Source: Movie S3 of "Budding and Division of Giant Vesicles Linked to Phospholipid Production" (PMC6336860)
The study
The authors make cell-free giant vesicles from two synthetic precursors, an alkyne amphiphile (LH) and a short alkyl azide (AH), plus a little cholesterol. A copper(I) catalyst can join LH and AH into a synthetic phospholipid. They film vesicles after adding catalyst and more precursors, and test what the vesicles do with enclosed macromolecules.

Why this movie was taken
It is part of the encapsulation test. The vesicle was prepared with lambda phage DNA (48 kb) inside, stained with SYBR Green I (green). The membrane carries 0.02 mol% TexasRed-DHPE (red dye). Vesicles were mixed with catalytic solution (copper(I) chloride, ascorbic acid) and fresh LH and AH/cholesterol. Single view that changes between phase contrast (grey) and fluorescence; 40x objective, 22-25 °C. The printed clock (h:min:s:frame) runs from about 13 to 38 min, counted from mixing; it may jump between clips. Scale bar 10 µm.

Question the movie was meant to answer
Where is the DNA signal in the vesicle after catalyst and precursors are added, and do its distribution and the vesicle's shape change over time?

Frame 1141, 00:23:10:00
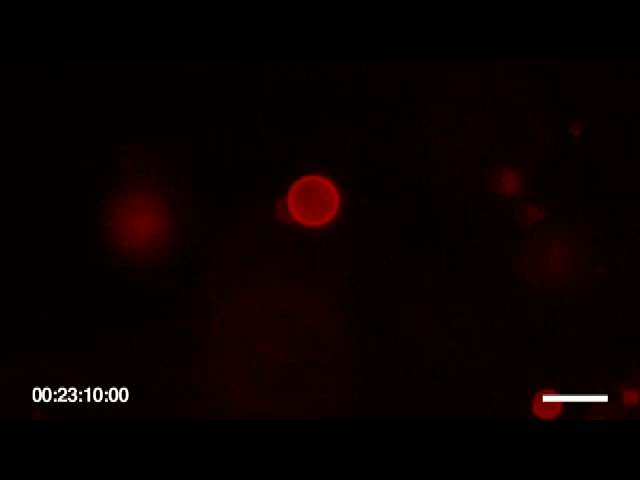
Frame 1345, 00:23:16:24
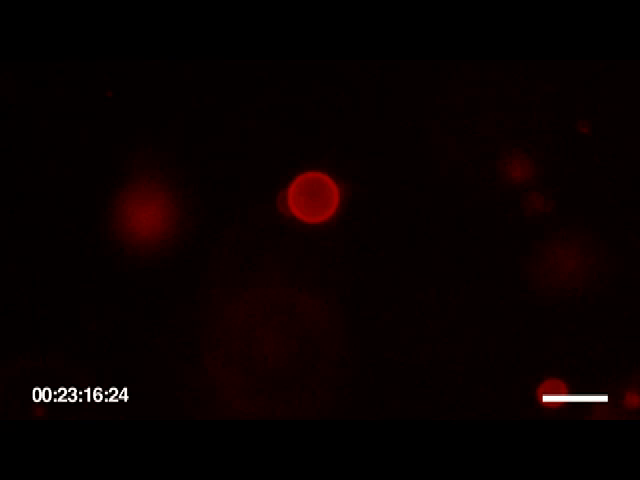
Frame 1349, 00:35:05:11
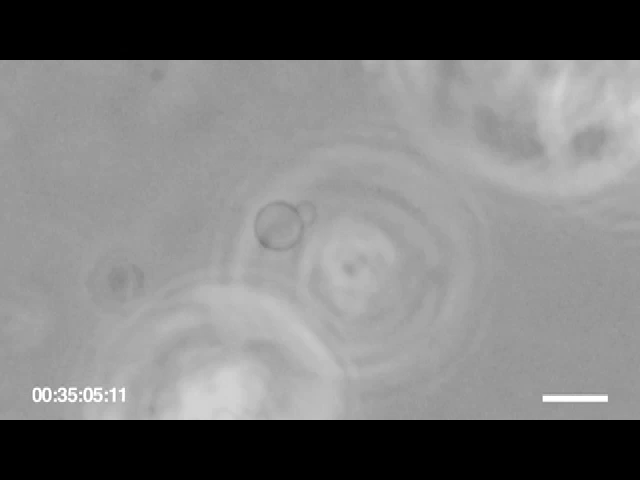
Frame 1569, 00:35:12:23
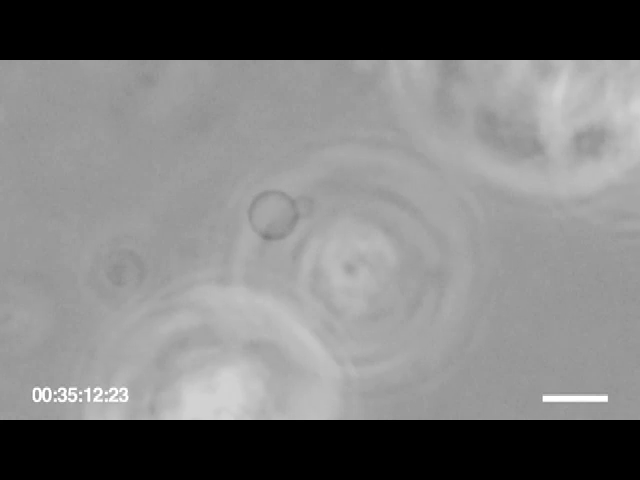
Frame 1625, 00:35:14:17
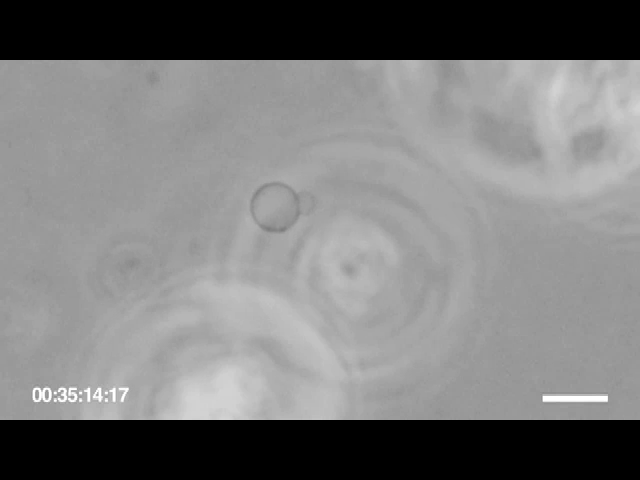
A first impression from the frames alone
The companion is poor in membrane dye but nearly as rich in DNA stain as the mother. Seen: the companion has about a fifth to a quarter of the main body's TexasRed-DHPE signal, but its in-focus SYBR Green I rim is about two thirds of the main rim. Known: dye simply dissolved in bilayers should follow the amount of membrane, and an intact neck in a single continuous bilayer would let a labelled lipid equalise within seconds. Inference: SYBR Green I reports something other than membrane amount, most simply DNA held at both boundaries. The companion wall may have fewer bilayers or be diluted by new unlabelled lipid. If it is a bud, it received proportionally more DNA than labelled lipid. The two views are 15 min apart and identity across the gap is probable, not proven.

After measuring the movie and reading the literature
Bud pale in membrane dye, normal in DNA
In the one vesicle filmed with both stains, the bud carries about a third of the mother's membrane dye per unit area but about the same DNA-stain signal per unit area, a contrast the source paper already reports.

What cannot be tested comes first. Only one mother-bud pair was filmed with both stains, the two clips are 15 minutes apart, and the other three movies have no fluorescence. The decisive controls, same-time two-colour imaging and catalyst-treated vesicles without DNA, are not available.

Within that limit the observation holds. After treatment, a vesicle loaded with stained lambda DNA grows a bud. With the mother's halo removed, the bud's TexasRed rim is 0.25 of hers and its body 0.36. Its SYBR Green rim is 0.67 in a first fit and 0.70 in a refit, above 0.45 in 24 of 24 frames; empty background gives 0.07.

Size matters in a wide-field microscope: a smaller shell has a dimmer rim at equal dye per area. The model predicts 0.66-0.73 for these radii. So DNA signal per area is about equal, and membrane dye about a third. The bud is poor in dye, not clearly rich in DNA. The green centre ratio is too noisy to settle this further (0.65-1.69), and the mother's own centre-to-rim ratio differs between channels, so the cross-channel ratio is approximate.

Phase contrast needs no dye, and there the bud wall has 0.42 of the mother's contrast. Pale walls recur in S1 and S2, though two S2 frames are only mildly pale, and by eye in S4. So less wall material is likely part of the cause. Corrected for size, the phase deficit is milder than the red one, so loss or quenching of TexasRed may contribute. Surface-bound DNA is consistent with DNA staying in the lumen without catalyst. Bilayer number, the side on which DNA sits, and the cause were not measured.

The paper already makes the point. Results report asymmetric TexasRed and pale buds; the Discussion contrasts this with symmetric DNA and gives the fewer-bilayers, quenching and copper-binding explanations. Fig 4F and 4H show these clips; S4 and S5 show the red, S11 the green. The stain-only control is captioned as an immature mother, with no catalyst mentioned, which leaves a small gap. The nearest other paper opened, PMC6502804, concerns membrane-bound DNA and division but not this comparison in the passages read. What remains new is a per-area estimate in one pair, so interest is low.

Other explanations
1. TexasRed excluded, diluted by new lipid, or quenched near triazole lipid (also the authors' proposal). Explains red being lower than phase; alone it does not explain the pale wall. About 25% as main cause.
2. Display scaling, focus or the 15 min gap makes the mismatch. For: channels are not strictly comparable. Against: red rim and body agree, and in the paper's other vesicles red buds are pale (Figs S4, S5) while green is similar (Fig S11). About 10%.
3. Free SYBR lights the bud membrane. Fig S13 shows no green without DNA, but it is captioned as an immature mother with no catalyst mentioned, so this is not excluded in treated vesicles. About 5%.
4. The companion is a stuck-on thin vesicle, or differs between 23 and 35 min. Budding in S1 and S2 and the flank bulge at 20 min speak against, but identity across the gap was not tracked. Under 10%, overlapping the others.
The reader's "proportionally more DNA than labelled lipid" holds as a relative statement; preferential DNA delivery is not needed.

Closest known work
PMC6336860 (source, opened): same vesicle and same contrast, stated and plotted; only the per-area ratio is added here. PMC6502804 (opened in passages): giant vesicles with Texas Red-DHPE and membrane-associated DNA affecting division; cationic lipids, and no mother/bud comparison of dye with DNA in the passages read. PMC3614652 (not opened, search listing): Mg-induced DNA adsorption on phosphatidylcholine vesicles; makes metal-mediated surface binding plausible, not tested for copper. PMC8707093 (not opened): DNA spots in a dyed vesicle membrane.

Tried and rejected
Peak-picking noise: blank sites 0.07 against 0.67. Green fit stuck at its lower radius limit: redone, 0.70 at radius 10. Saturation and mother halo: ruled out or subtracted. Green bulge at 20 min as a matched-time ratio: overlapped and defocused, not used as a number. Limited-depth shell model: unusable centre values, dropped. S2 frame 2451 (ratio 4.28) swapped mother and bud: rejected.

